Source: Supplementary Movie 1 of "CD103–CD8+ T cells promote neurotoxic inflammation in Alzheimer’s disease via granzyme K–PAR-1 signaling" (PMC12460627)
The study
The authors study CD8+ T cells in the brain in Alzheimer's disease, using the 3xTg-AD mouse model and human samples. Part of the work tests whether granzyme K (GrK), a protease made by some T cells, acts on neurons, and whether a receptor called PAR-1 is involved.

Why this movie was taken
It is the negative control (Ctrl-) of a set of three; the other two show GrK at 150 nM, without and with a PAR-1 inhibitor. Primary neurons from the hippocampus of newborn 3xTg-AD mice, cultured for about two weeks, were filmed alone, with no GrK, inhibitor or T cells added. Red is Biotracker 609 Red Ca2+ AM dye, reporting intracellular calcium; grey appears to be a transmitted-light view. Single panel, widefield, 20x objective. The methods give one image every 10 min for 5 h; the printed clock runs from 0:00 to 300:01, taken as minutes:seconds. The file has more distinct frames than that interval would give; the reason is not stated. The length of the white scale bar is not stated for the movie.

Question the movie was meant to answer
What does the intracellular calcium signal do in untreated neurons over 5 h of imaging?

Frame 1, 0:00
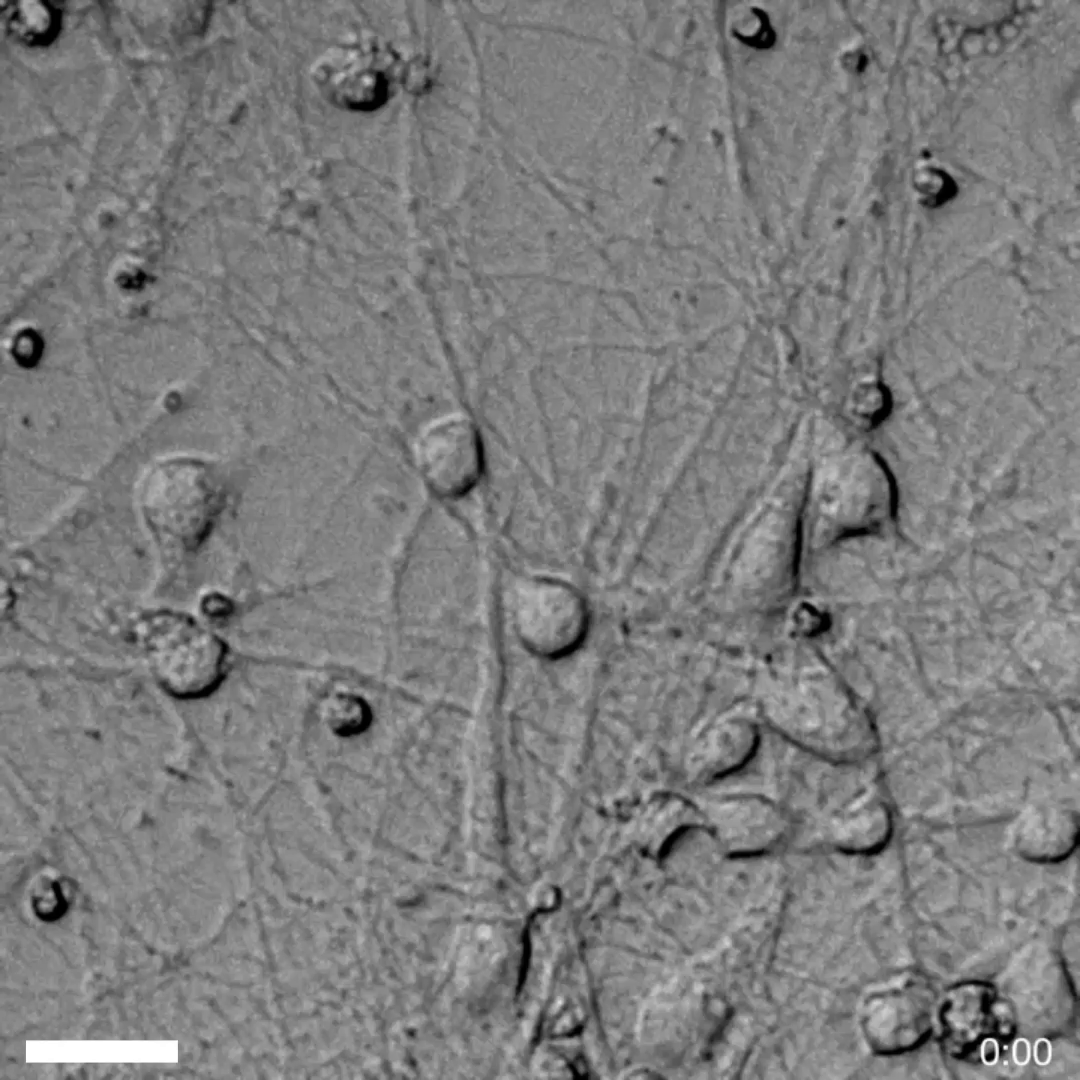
These are hippocampal neurons from newborn 3xTg-AD mice, grown for about two weeks into a network: rounded or pear-shaped cell bodies give rise to neurites that cross the field and gather into bundles. Flatter cells among them may be glia, though no marker distinguishes them here. Small, dark, refractile bodies and granular clusters are probably cells that died earlier in culture, a common background in primary preparations.

Neurons normally hold cytosolic calcium near 100 nM, over ten thousand times below the level outside, using membrane pumps, Na+/Ca2+ exchange and uptake into the ER and mitochondria. Firing admits calcium briefly; a lasting rise suggests sustained entry, store release or failing clearance. Proteases can cleave PAR-1, which in many cells couples through Gq and IP3 to ER release, the route by which GrK might act. With no GrK or T cells here, this film tests whether the neurons keep calcium low by themselves, despite their AD transgenes and hours of imaging.

At the start, no cell body or neurite shows Biotracker signal above the display threshold, while the larger somata have smooth, intact outlines and connected processes. This fits low resting calcium, but the dye is not ratiometric, so weak loading or display scaling could also hide a modest level, and brief spikes could fall between frames.

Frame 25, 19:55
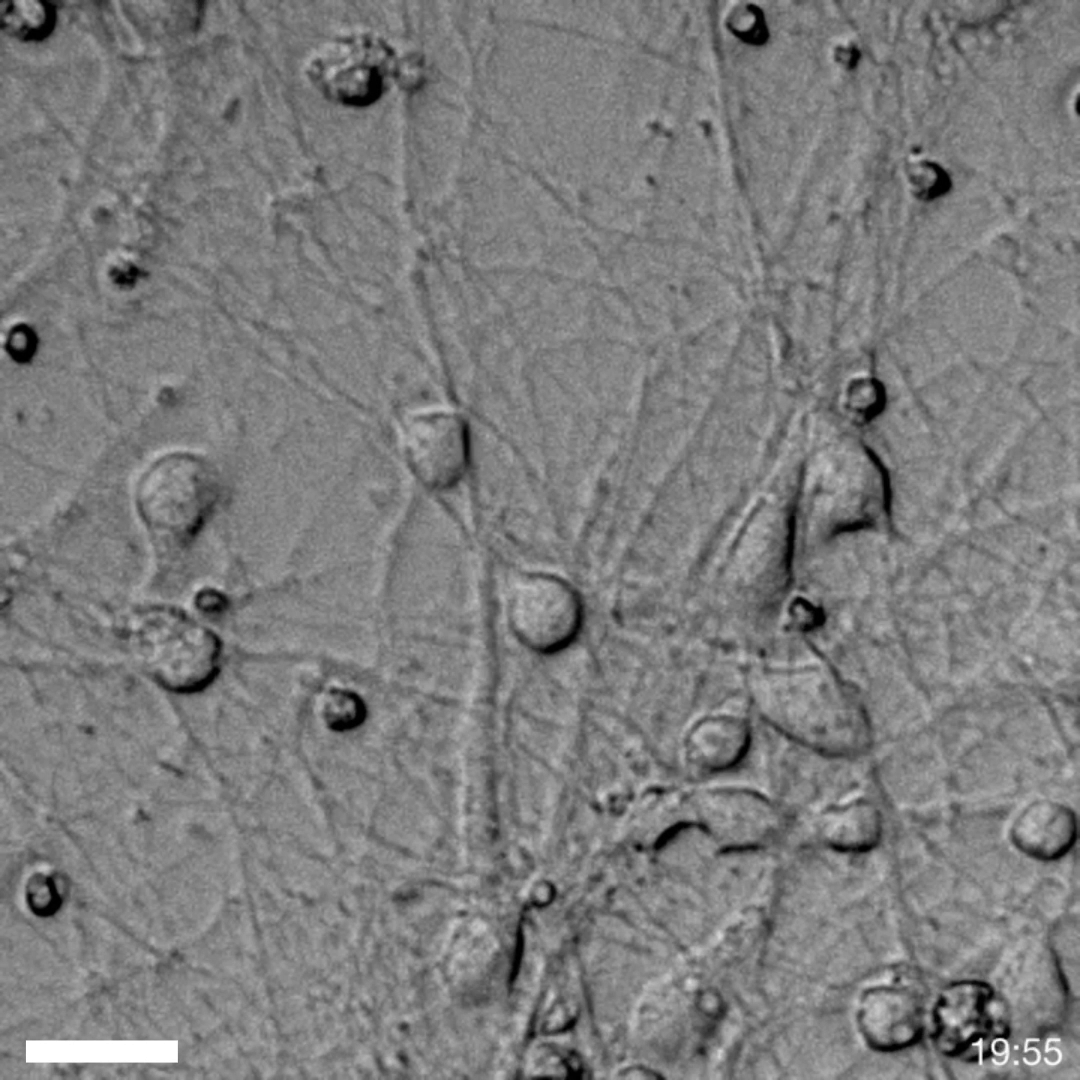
The neurons still hold their calcium low: after about 20 min no soma or neurite gives Biotracker signal above the display threshold, so nothing suggests a sustained calcium load building up. The cells look the same until about 10 min, then differ in one step and hardly change afterwards. This suggests each ten-minute exposure is shown repeatedly, so the interval may contain only two real samplings, and brief firing-related transients would be missed.

Between those samplings the network keeps its layout, and the main neurites show no beading or retraction. One small soma in the central cluster becomes rounder, its larger neighbour shows a sharper upper border, and a soma at a neurite junction looks slightly more angular. Living cells shift like this as actin and adhesion tension adjust, but a small focus change could also explain it. None of these cells shows the swelling or blebbing expected in calcium-driven injury.

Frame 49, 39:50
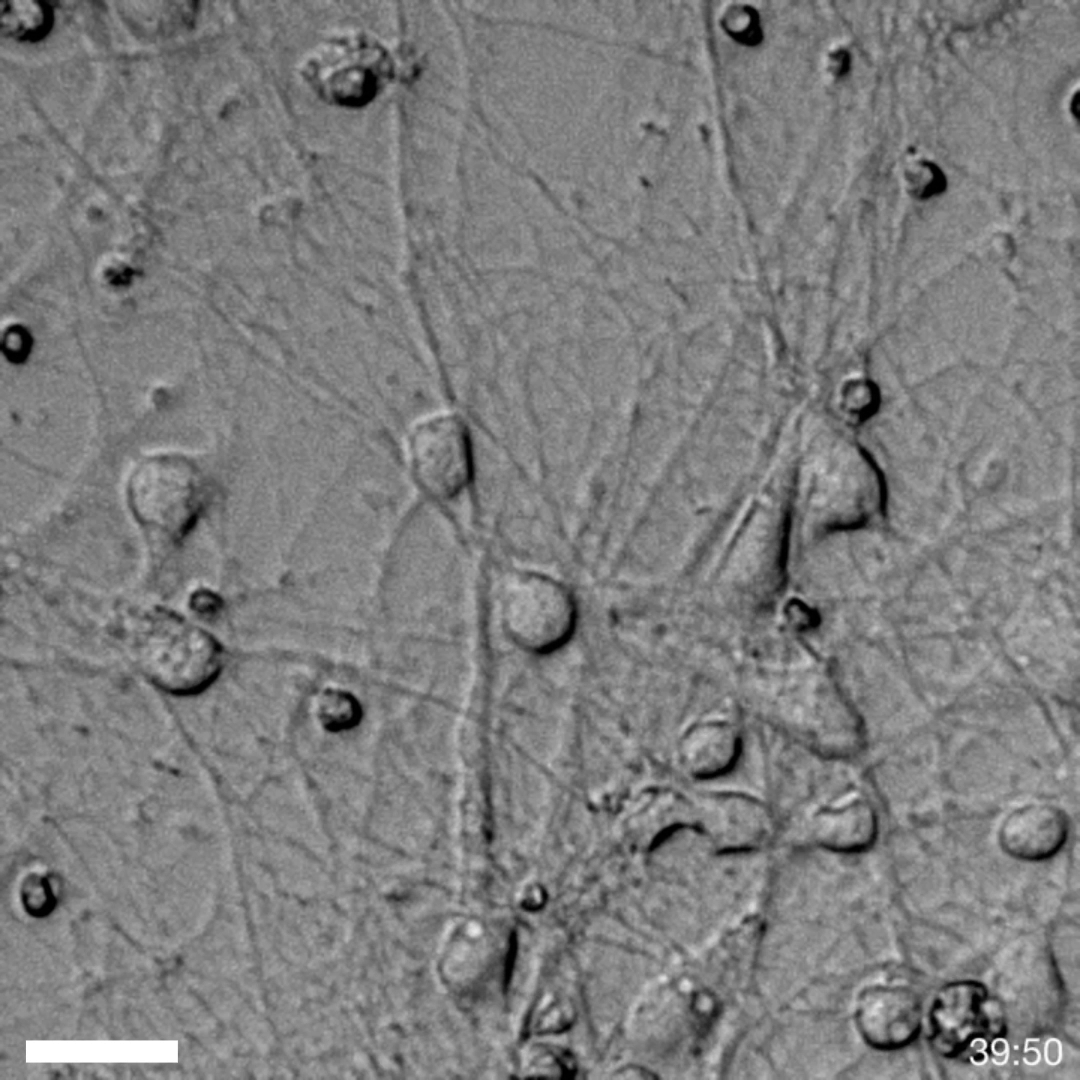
The neurons still keep their calcium low: no soma or neurite has crossed the Biotracker display threshold by about 40 min, so neither the AD background nor the imaging has yet caused a sustained rise detectable here. The cells again change in two steps, soon after 20 min and near 30 min, which supports ten-minute sampling.

The lower soma at the end of the thick vertical neurite changes most. At the start it was a pale, flat oval; now it gains a firm outline, and the neurite just above it gains darker edges and small granules. Nearby round somata keep the same contrast, so this is more than a general focus shift: the cell is probably rounding up and thickening as its adhesion or cortical tension changes. A neighbouring lower soma sharpens in the same way, and both carry bright round inclusions, possibly vacuoles or lipid droplets.

The broad, flat cell below the central cluster loses definition along its upper and left margins and looks more triangular, as if its thin edge were retracting. Actin-driven edge remodelling could do this, and glia often move this way, but the cell's identity is unknown. The main neurites stay continuous, so these local changes do not amount to network injury.

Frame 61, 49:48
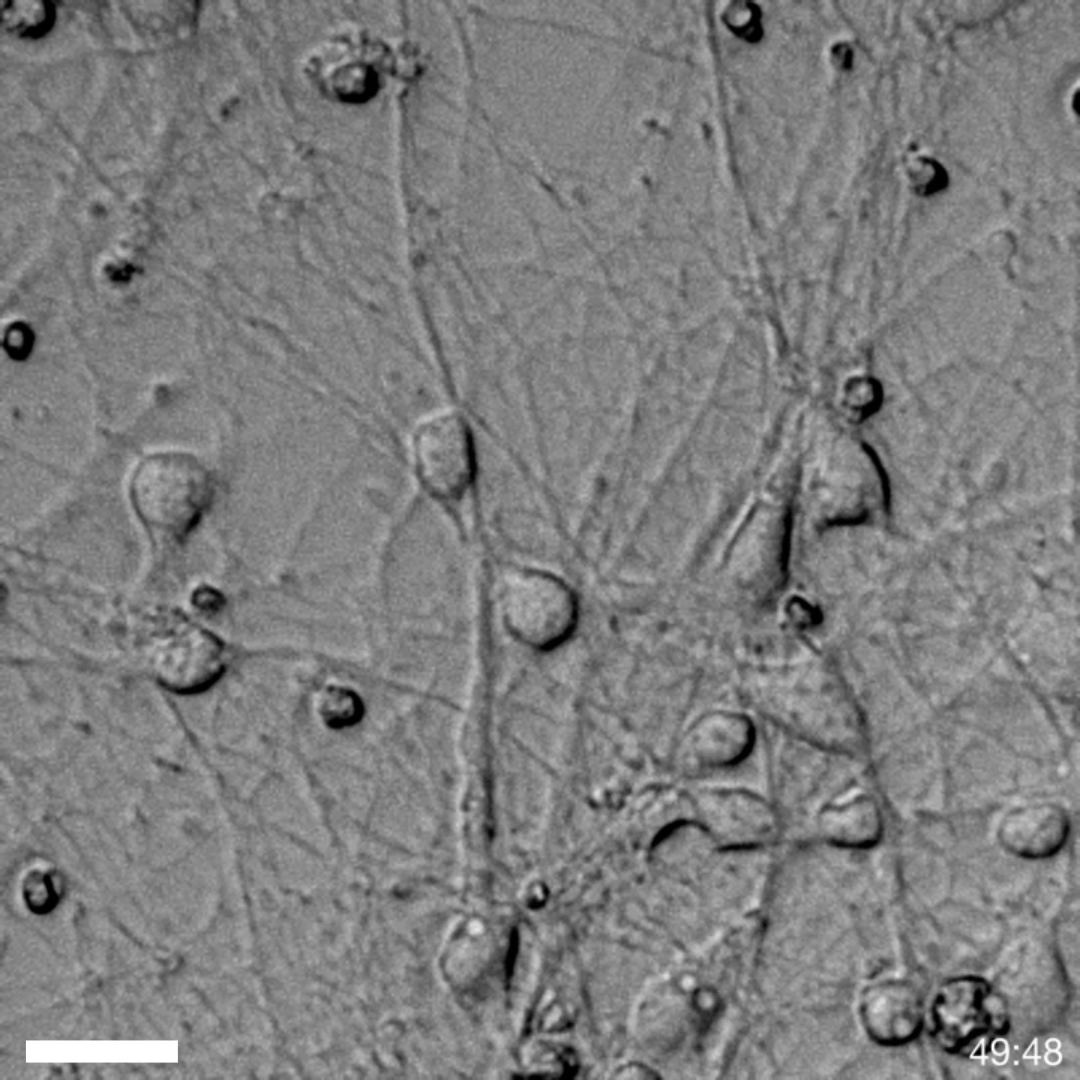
The neurons continue to hold calcium low: at about 50 min no soma or neurite exceeds the Biotracker threshold, even as some cells change shape. The changes appear together just after 39:50 and then hold, as expected from one new ten-minute sampling, so their true speed is unknown.

The small soma beside the flat triangular cell changes from round to a tilted oval and shifts slightly toward that cell, by more than the small drift of the whole field. The flat cell's blunt lower corner now tapers into a line running toward the neighbouring soma. Actin-driven spreading and tension on shared adhesions could produce both changes, which argues against simple retraction of this cell. Fine processes also look sharper, however, so a focus shift may contribute.

The round inclusions in the lower soma persist, making real vacuoles or droplets more likely. The main neurites remain continuous, with no sign that this remodelling accompanies a sustained calcium rise.

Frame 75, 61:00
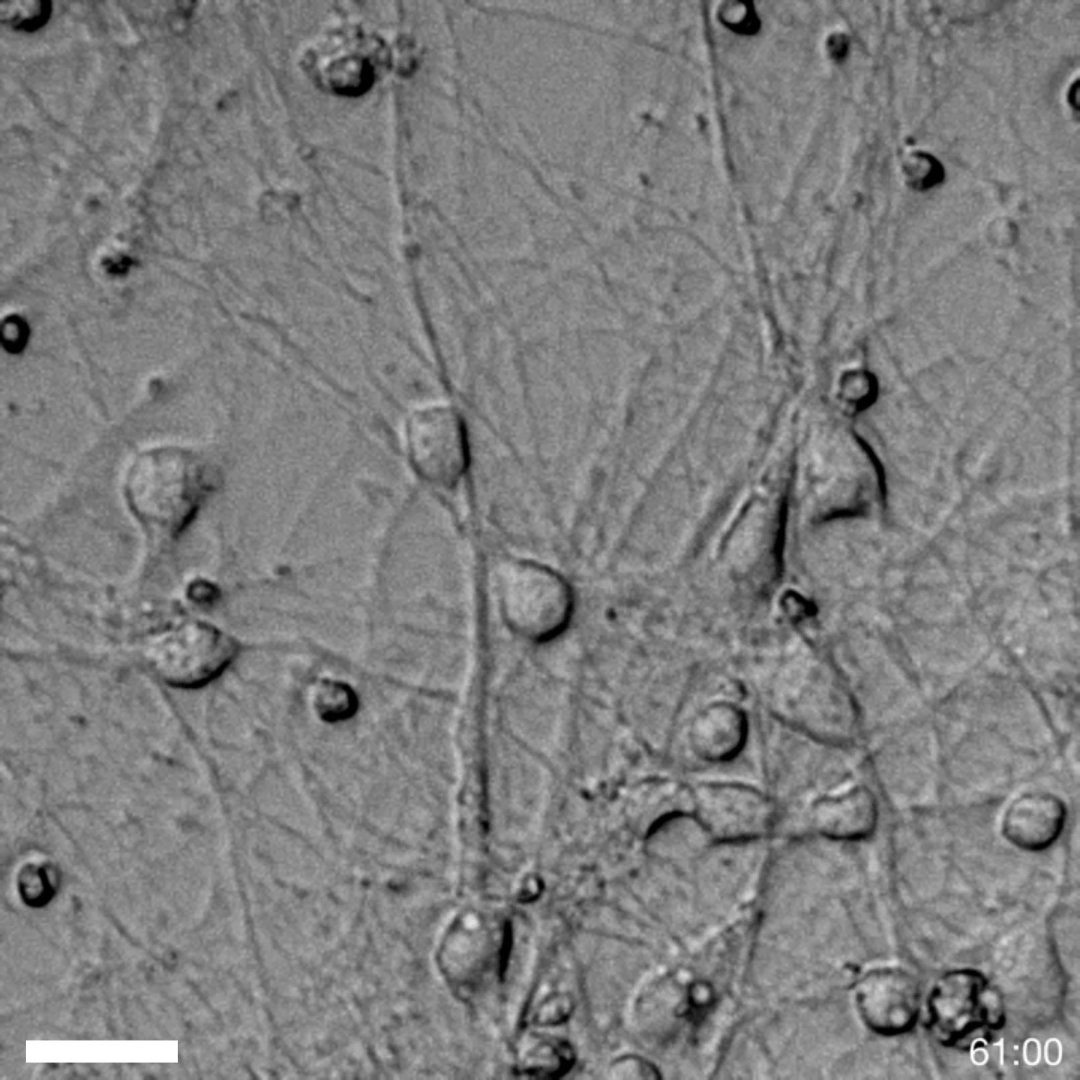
The neurons still keep calcium low: by 61 min no soma or neurite exceeds the Biotracker threshold, so the shape changes are not accompanied by a sustained rise large enough to register.

The small soma beside the flat cell rounds up again in the sampling just after 49:48, then becomes slightly narrower in the one near 60 min. Its tilted oval was therefore a passing shape, which weakens my idea of lasting tension toward the flat cell and better fits fluctuating cortical actin and adhesion. A small knob stands out at its upper edge in both samplings. It could be a membrane protrusion, a single bleb or an attached fragment, but the soma neither swells nor breaks up.

The lower soma continues to thicken: its outline is now closed, and a small round body sits at its lower pole near 60 min. From the first of these samplings the granular soma to the left tapers clearly into its right-hand neurite, and near 60 min the pear-shaped soma above it gains a faint, fuzzy side margin, possibly a local protrusion or a process crossing it. The main neurites remain continuous, so the network still looks structurally stable.

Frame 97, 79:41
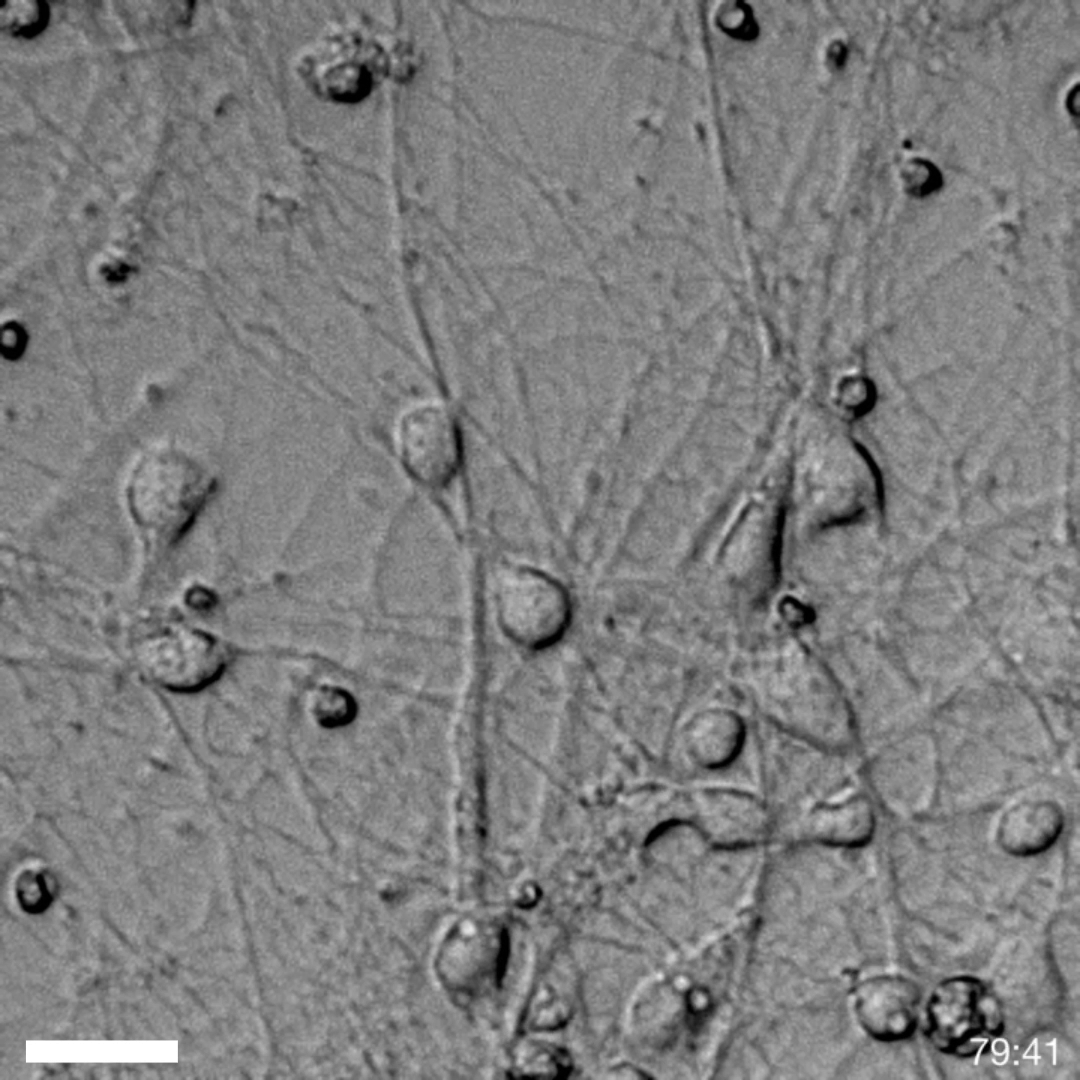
The neurons still keep their calcium low: at nearly 80 min no soma or neurite exceeds the Biotracker threshold, so nothing suggests that the AD background or the imaging is overwhelming calcium clearance. Only one new sampling falls in this interval, near 70 min.

The small soma beside the flat cell keeps a smooth, rounded outline, and its upper knob becomes paler and less distinct but does not disappear. A structure that persists for over 20 min without the soma swelling fits a stable protrusion or a piece of neighbouring membrane better than a bleb, which normally retracts within minutes.

Over the same step, the soma near the right edge becomes a tilted oval, and the pear-shaped soma's fuzzy side margin becomes a short point, probably through small shifts in local tension. The main neurites remain continuous and the flat cell keeps its tapered corner, so remodelling remains local.

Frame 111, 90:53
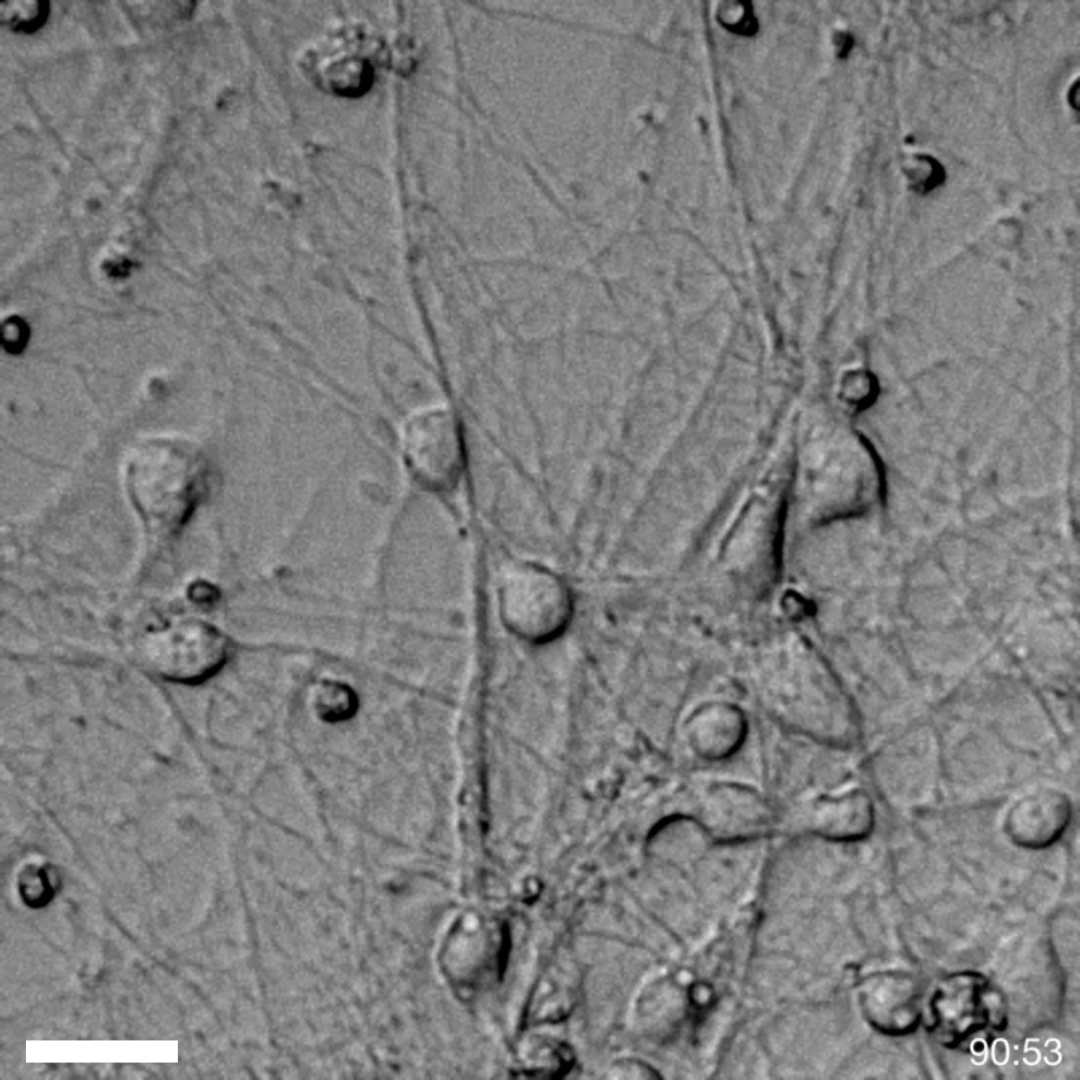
The neurons still keep their calcium low: at nearly 91 min no soma or neurite exceeds the Biotracker threshold, so small shape changes continue without a detectable sustained load.

The small soma beside the flat cell still carries its upper knob, sharper just after 79:41 and similar near 90 min as the soma itself becomes rounder. The knob has now held the same place for about 40 min, which favours a lasting protrusion or a neighbouring structure resting on the cell. Near 90 min the soma by the right edge relaxes from a tilted oval toward a circle, suggesting reversible cortical tension, and the flat cell's lower margin softens.

At the left end of the arched cell below, a once continuous edge looks more granular and broken. Local membrane retraction or process fragmentation could do this, but focus also shifts. The main neurites remain continuous, so any such change is local.

